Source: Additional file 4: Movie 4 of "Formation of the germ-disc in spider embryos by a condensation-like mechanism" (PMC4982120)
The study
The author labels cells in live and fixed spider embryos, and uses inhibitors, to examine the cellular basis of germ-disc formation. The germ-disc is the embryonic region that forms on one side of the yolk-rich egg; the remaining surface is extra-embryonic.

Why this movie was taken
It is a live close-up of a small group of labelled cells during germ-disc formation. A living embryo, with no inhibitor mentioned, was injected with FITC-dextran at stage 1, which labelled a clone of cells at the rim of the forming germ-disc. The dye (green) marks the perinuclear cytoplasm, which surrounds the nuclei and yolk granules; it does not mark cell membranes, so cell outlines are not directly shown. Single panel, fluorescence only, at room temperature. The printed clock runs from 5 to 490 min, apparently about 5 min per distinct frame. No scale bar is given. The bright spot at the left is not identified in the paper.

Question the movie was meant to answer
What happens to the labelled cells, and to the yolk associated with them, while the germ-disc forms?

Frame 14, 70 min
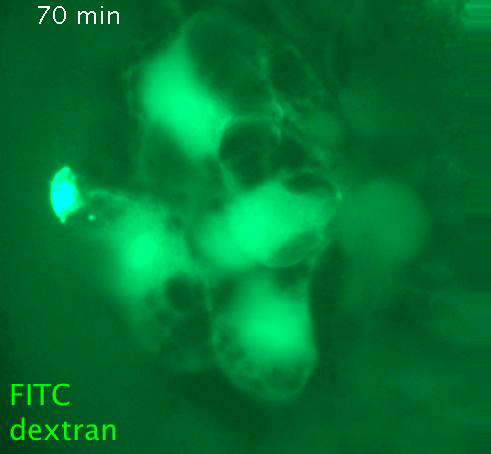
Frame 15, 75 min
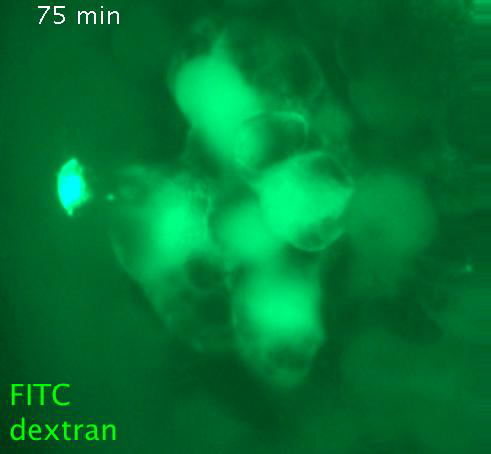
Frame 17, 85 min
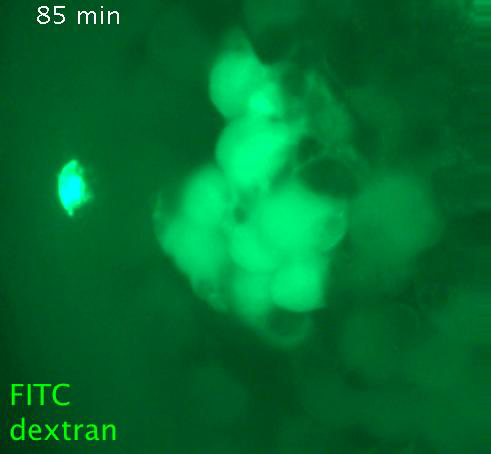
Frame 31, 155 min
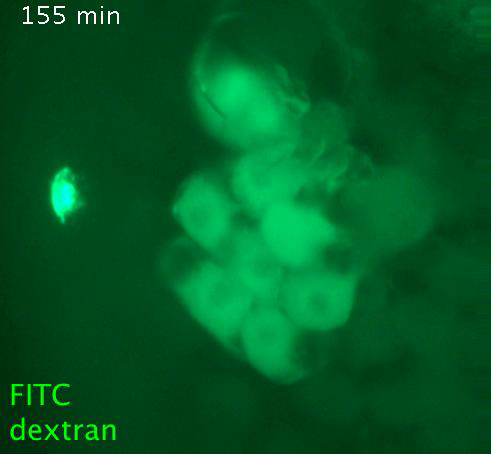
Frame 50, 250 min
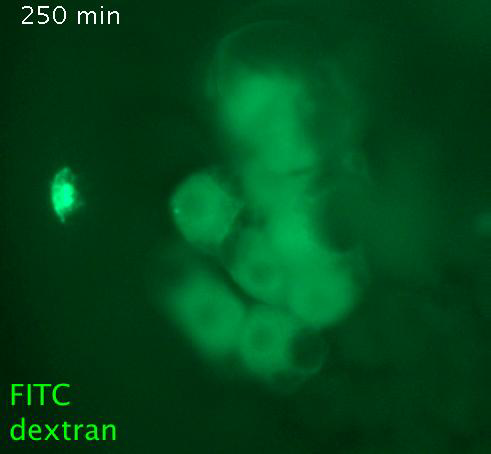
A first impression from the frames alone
The uppermost cell takes a different path: it re-expands around a huge yolk body and its cytoplasm moves away from the clone. Seen: at 85-110 min the uppermost mass is compact, like its sisters. From about 130 min thin arcs appear beyond it. By 150-235 min they outline a dark sphere much larger than any other granule in the clone, with the cytoplasm pushed to its clone-facing side and a thin dark slit between rim and mass at about 150-195 min. At 250-275 min the rim encloses the mass, and the brightest cytoplasm has moved to the far side, away from the clone, while the lower cells pack together. Inference: a clone straddling the rim may split into yolk-shedding disc cells and a cell that keeps its yolk and stays peripheral or extra-embryonic. Alternatively the cell is sinking into yolk. The background does not mention divergent behaviour within one clone. Changes of focus near 250 and 295 min limit confidence.

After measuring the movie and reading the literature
Edge cell appears beside a large yolk body
In one labelled group of about eight spider-embryo cells, the single cell at the edge comes to lie against a very large, faintly rimmed dark body, probably yolk, while lower cells pack together; this fits the known yolk-keeping cells outside the germ-disc, but part of its apparent move away is the whole embryo shifting, and its fate was not tested.

What was not tested comes first: rim ownership, depth and fate need membrane, nuclear and fate markers in z-stacks, which this movie lacks. Everything below concerns one of about eight labelled masses, in one clone and one embryo.

Spider germ-disc cells shrink and lose yolk, whereas the few cells left outside become wide, thin and yolk-rich. Does this rim clone show both behaviours?

The first reader's picture is partly right. From about 125 min faint arcs appear above the clone, and from 145 min they outline a dark sphere. Circle fits mostly agree on one centre and a radius of 75-81 px, about 2.5 labelled cell bodies wide. Until 240 min the uppermost labelled mass sits on its clone-facing side, while lower cells round up and pack.

Two parts need correcting. First, nothing measurably re-expands: the rim appears near full size and holds it, and large dark bodies already lay beside this cell before 75 min. Fit scores alone cannot separate the earliest rim frames from background, and real cell edges outscore the rim. Second, the crossing to the far side straddles a jump of the embryo. At frames 48-49 the bright spot stays still and sharp while the labelled patches move together by 9-15 px: a shift or tilt rather than refocusing. At frames 49-58 the top mass moves further than its neighbours by 13-39 px depending on method, less than a cell body. A second nested arc means the reference contour may have changed. From 295 min true refocusing hides the cell's final yolk content.

The contrast is also less clean than claimed: a lower cell keeps a smaller yolk granule to at least 350 min, and the second mass of the upper column also stays outside the packed group.

The likeliest reading is ordinary: the clone touches the border and its outermost member is an extra-embryonic or late-condensing cell on a big yolk globule. The paper states and draws that such cells keep yolk, and similar globules appear in Movies 7 and 8. The main rival is underlying yolk or a neighbour brought into profile by tilt, which widefield dextran cannot exclude.

The top mass has two brightness peaks at 155-240 min. The paper reports binucleate extra-embryonic cells, but no daughter nuclei are seen here.

The only Movie 4 stills found, Fig. S3b, follow a lower cell. Open-paper searches found no such divergence within one rim clone. This is a single, blurred example of a known kind.

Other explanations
(a) The sphere is underlying yolk or an unlabelled neighbour, outlined by scattered light or the labelled cell's edge. For: widefield, two nested arcs at frames 52-58, dim neighbours, abrupt appearance. Against: the rim meets the labelled mass. About 25%.
(b) Rolling or tilt brings an already present yolk-rich cell into profile. For: static spot while the clone jumps, constant sphere size, large bodies visible beforehand. Against: residual motion of 13-39 px after subtracting neighbours. Almost certain contributor; sole cause of the timing about 35% (overlaps with the best explanation).
(c) A normal disc cell, delayed in shedding yolk. For: still beside the clone at 490 min; a lower cell also kept a granule to at least 350 min. Against: it does not pack with the lower group. About 15-20%.
(d) Failed division giving two perinuclear masses in one cell, as the paper describes elsewhere. For: two peaks at frames 31-48; two column masses later about 90 then about 52 px apart. Against: no daughter nuclei, a yolk crease could split the mass, the later lower mass may be the second cell. About 20% (compatible with the best explanation).
(e) Sinking into yolk: cannot be separated from tilt without z; about 10%.

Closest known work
Nearest: PMC4982120 (source, opened in passages and figures): the same two behaviours, yolk loss in disc cells and yolk retention in extra-embryonic cells, at population level. Left as new: only one uncertain example of both within one labelled rim clone. PMC9574639 (review, opened in passages): most blastoderm cells join the disc, a few opposite it form a large-celled squamous region; no clone-level yolk behaviour in what was read. PMC9535882 (opened in passages): cells from around the abembryonic pole stay out of the disc; no yolk-body imaging in what was read. PMC7082966 (opened in passages): clonal labelling methods. PMC3141654 (opened in passages): Cupiennius, yolk-filled extra-embryonic hemisphere, no dense disc. The P. japonica study the source cites as [17] was not read.

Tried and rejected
Gradual growth of the sphere: rejected, fitted radius near constant. Refocus at 250 min: not supported by the static spot; embryo shift or tilt preferred. Full displacement as migration: reduced after subtracting neighbours. Circle score alone as proof of the rim: rejected, pre-rim frames score alike. Division of the top mass at about 130-155 min: two peaks but no nuclei, left open. Nuclear fusion in Movie 7 from dot counts: magenta 4 to 3 at the last frame, possibly a dot out of view, not used. Spot positions in the call-6 table partly track cell edges, so motion comes from a check.

